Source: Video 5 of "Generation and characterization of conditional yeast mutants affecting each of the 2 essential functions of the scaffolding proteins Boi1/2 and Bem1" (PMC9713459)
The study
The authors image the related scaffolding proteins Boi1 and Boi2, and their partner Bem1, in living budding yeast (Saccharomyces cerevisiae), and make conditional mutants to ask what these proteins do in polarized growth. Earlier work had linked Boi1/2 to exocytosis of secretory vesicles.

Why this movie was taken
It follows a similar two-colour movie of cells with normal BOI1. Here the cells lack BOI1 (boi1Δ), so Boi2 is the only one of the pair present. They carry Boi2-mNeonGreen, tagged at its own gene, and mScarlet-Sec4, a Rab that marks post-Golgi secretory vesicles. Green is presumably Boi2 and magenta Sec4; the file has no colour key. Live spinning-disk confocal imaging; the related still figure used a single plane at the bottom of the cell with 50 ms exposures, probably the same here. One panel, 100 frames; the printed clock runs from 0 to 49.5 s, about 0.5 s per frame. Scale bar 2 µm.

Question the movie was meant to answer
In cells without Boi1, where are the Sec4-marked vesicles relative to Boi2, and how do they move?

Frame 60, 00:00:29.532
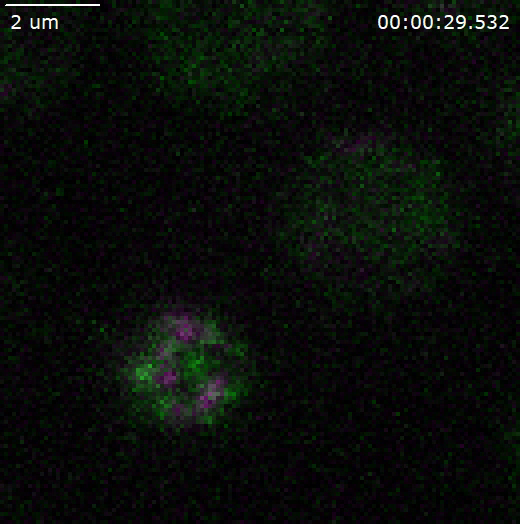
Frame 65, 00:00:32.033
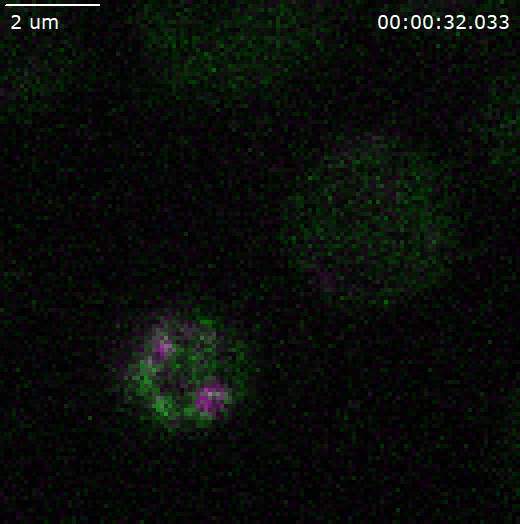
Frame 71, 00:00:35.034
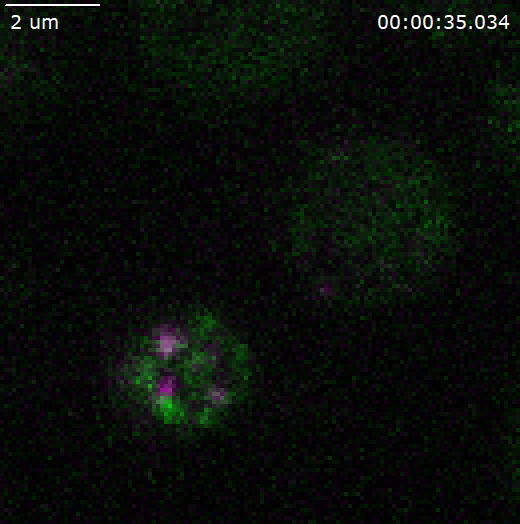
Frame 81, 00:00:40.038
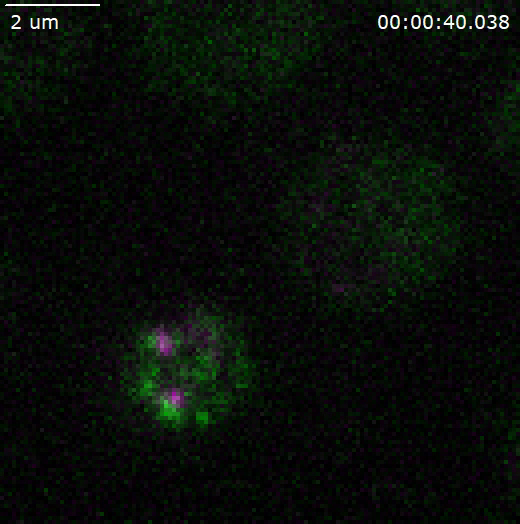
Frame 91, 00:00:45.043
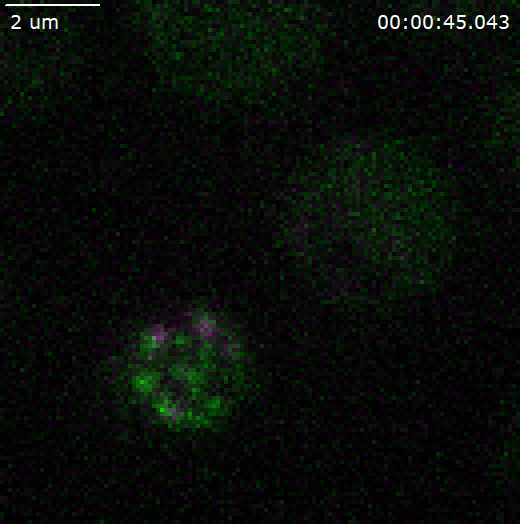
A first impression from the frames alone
One Sec4 site stays occupied for about 21 s, to the end of the movie. Seen: a Sec4 focus lies at nearly the same place on this flank in every sampled frame from about 28 s to 49.5 s. It wanders by only about 0.3 µm. It brightens to a peak near 33.5 s, broadens at 35-36.5 s, tightens at 38-40 s, dims at 42-43.5 s and then feeds or borders the late inward spread. My notes treated these as separate episodes and the summary said no holding site is permanent. This site lasts for nearly half of the movie. Established: single yeast vesicles are reported to tether for about 5 s (source cited in the notes). Inference: this is probably a local delivery hot spot through which several vesicles pass, for example at an actin cable end or a stable exocyst-rich site. A Golgi or endosomal element carrying Sec4 is also possible.

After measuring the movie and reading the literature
A vesicle docking spot occupied for twenty seconds
In one yeast bud lacking Boi1, secretory-vesicle signal stays at one spot near the bud edge for the last 20 seconds of the movie; this may be several vesicles docking there in turn, as already described in normal yeast, but the vesicles could not be counted.

Sec4 marks secretory vesicles, which reach the bud membrane, pause and fuse. The first reader noticed one place near the bud edge that seemed occupied for the last 21 s of a boi1Δ movie.

Seen: the observation holds for this one site in one bud. A Sec4 spot can be linked in all 46 frames from 55 to 100, never more than 0.21 µm from its mean position. It nearly empties at 29-29.5 s, so secure occupancy is the last 20 s. It brightens about fivefold to a peak at 33-34.5 s, peaks again at 40 s, and ends at about 40%. The exported file has a 3-frame running average, which blurs brief events but cannot create this persistence.

Untested: whether several vesicles use it. Single arrivals and losses cannot be resolved here. A chance test gives partial help. Cutting all Sec4 tracks into pieces and rotating each at random round the bud, a run this long arose in 0 of 200 trials with 5 s pieces and 5 of 200 with 8 s, but 26 of 200 with 12 s, and 95% with whole tracks. So the site is surprising only if vesicles stay about 8 s or less. They may stay longer here: tethering lengthens in cells with only tagged Sec4, which this haploid strain probably is.

The likeliest reading is still a few vesicles tethering in overlapping succession, because brightness rises and falls too much for one vesicle, whose Sec4 is reported to stay level until fusion. One or two slow vesicles, or a Golgi or endosomal body, remain possible.

Boi2 under this site is high (above 97% of rotations), but that holds for only 2 of 13 long Sec4 tracks in this bud, and 3 of 13 sit in below-average Boi2. The two colours also rise together at the site (r = 0.53). I therefore claim no role for Boi2.

Losing Boi1 is not shown to matter. The BOI1+ Video S4 has Sec4 tracks of 27, 21, 19 and 17 s, agreeing with the paper's remark that the strains look alike. That is one bud each. Fig. 3f shows only the BOI1+ strain, and Fig. 1h plots Boi patches, not Sec4.

The phenomenon is in print: Gingras et al. 2022 describe 'tethering hot-spots', warn that slow imaging makes them look like single long events, and suggest cable ends or Boi2 patches. What remains new is one possible case without Boi1. Faster imaging of many buds with a Golgi marker would settle it.

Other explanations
1) One or two slow-tethering vesicles, about 0.27. For: tethering lengthens with no untagged Sec4 (PMC9671497), and the strain table lists a Mat-a haploid with mScarlet-Sec4 (absence of untagged Sec4 inferred); level last 8 s; chance runs become common at 12 s residence. Against: a fivefold rise and 2.5-fold fall, where single tethered vesicles are reported constant then abruptly lost.
2) Golgi or endosomal element with Sec4, about 0.1. For: long life, no marker to exclude it. Against: mostly near-diffraction-limited size, strong fluctuation.
3) Chance passage of unrelated vesicles, about 0.07. Disfavoured for residences up to 8 s (0-5 of 200), not excluded at 12 s (26 of 200).
4) Processing artefact, under 0.02: running mean too short.
5) Effect of losing Boi1: not supported; the one BOI1+ bud shows similar residences.

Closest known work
PMC9671497 (Gingras et al. 2022 eLife; passages opened). Same: names 'tethering hot-spots' where Sec4 vesicles tether sequentially and/or simultaneously at one unresolvable place, warns that slow imaging makes them look like 15-18 s events, suggests actin cable ends or Boi2 patches (median 16.5 s) as basis; single tethering about 5 s. Differs: 176 ms 3D imaging and GFP-Sec4 diploids for tether timing; here a boi1Δ haploid, mScarlet-Sec4, slow single-plane. Left as new: one 20 s site in one boi1Δ bud; no boi1Δ hot-spot data seen in the passages read.
PMC9713459 (source; opened): same movie, residence not measured.
Alfaro 2011 and Donovan & Bretscher 2015 (15-18 s): known only through PMC9671497, not opened.

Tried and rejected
Repeated frames, drift, temporal filtering as cause: a 3-frame mean exists but is too short. Stepwise vesicle counting: unsafe with that mean. A boi1Δ-specific effect: S4 is similar. Boi2 as a general marker of long Sec4 sites: 2 of 13 long tracks above rank 0.95 in S5 and 4 of 23 in S4, so rejected as a general statement. Uniqueness: a lower-edge Sec4 track also links over frames 12-64 (up to 0.36 µm from its mean). Gaussian fit at frame 58 failed and was not used.

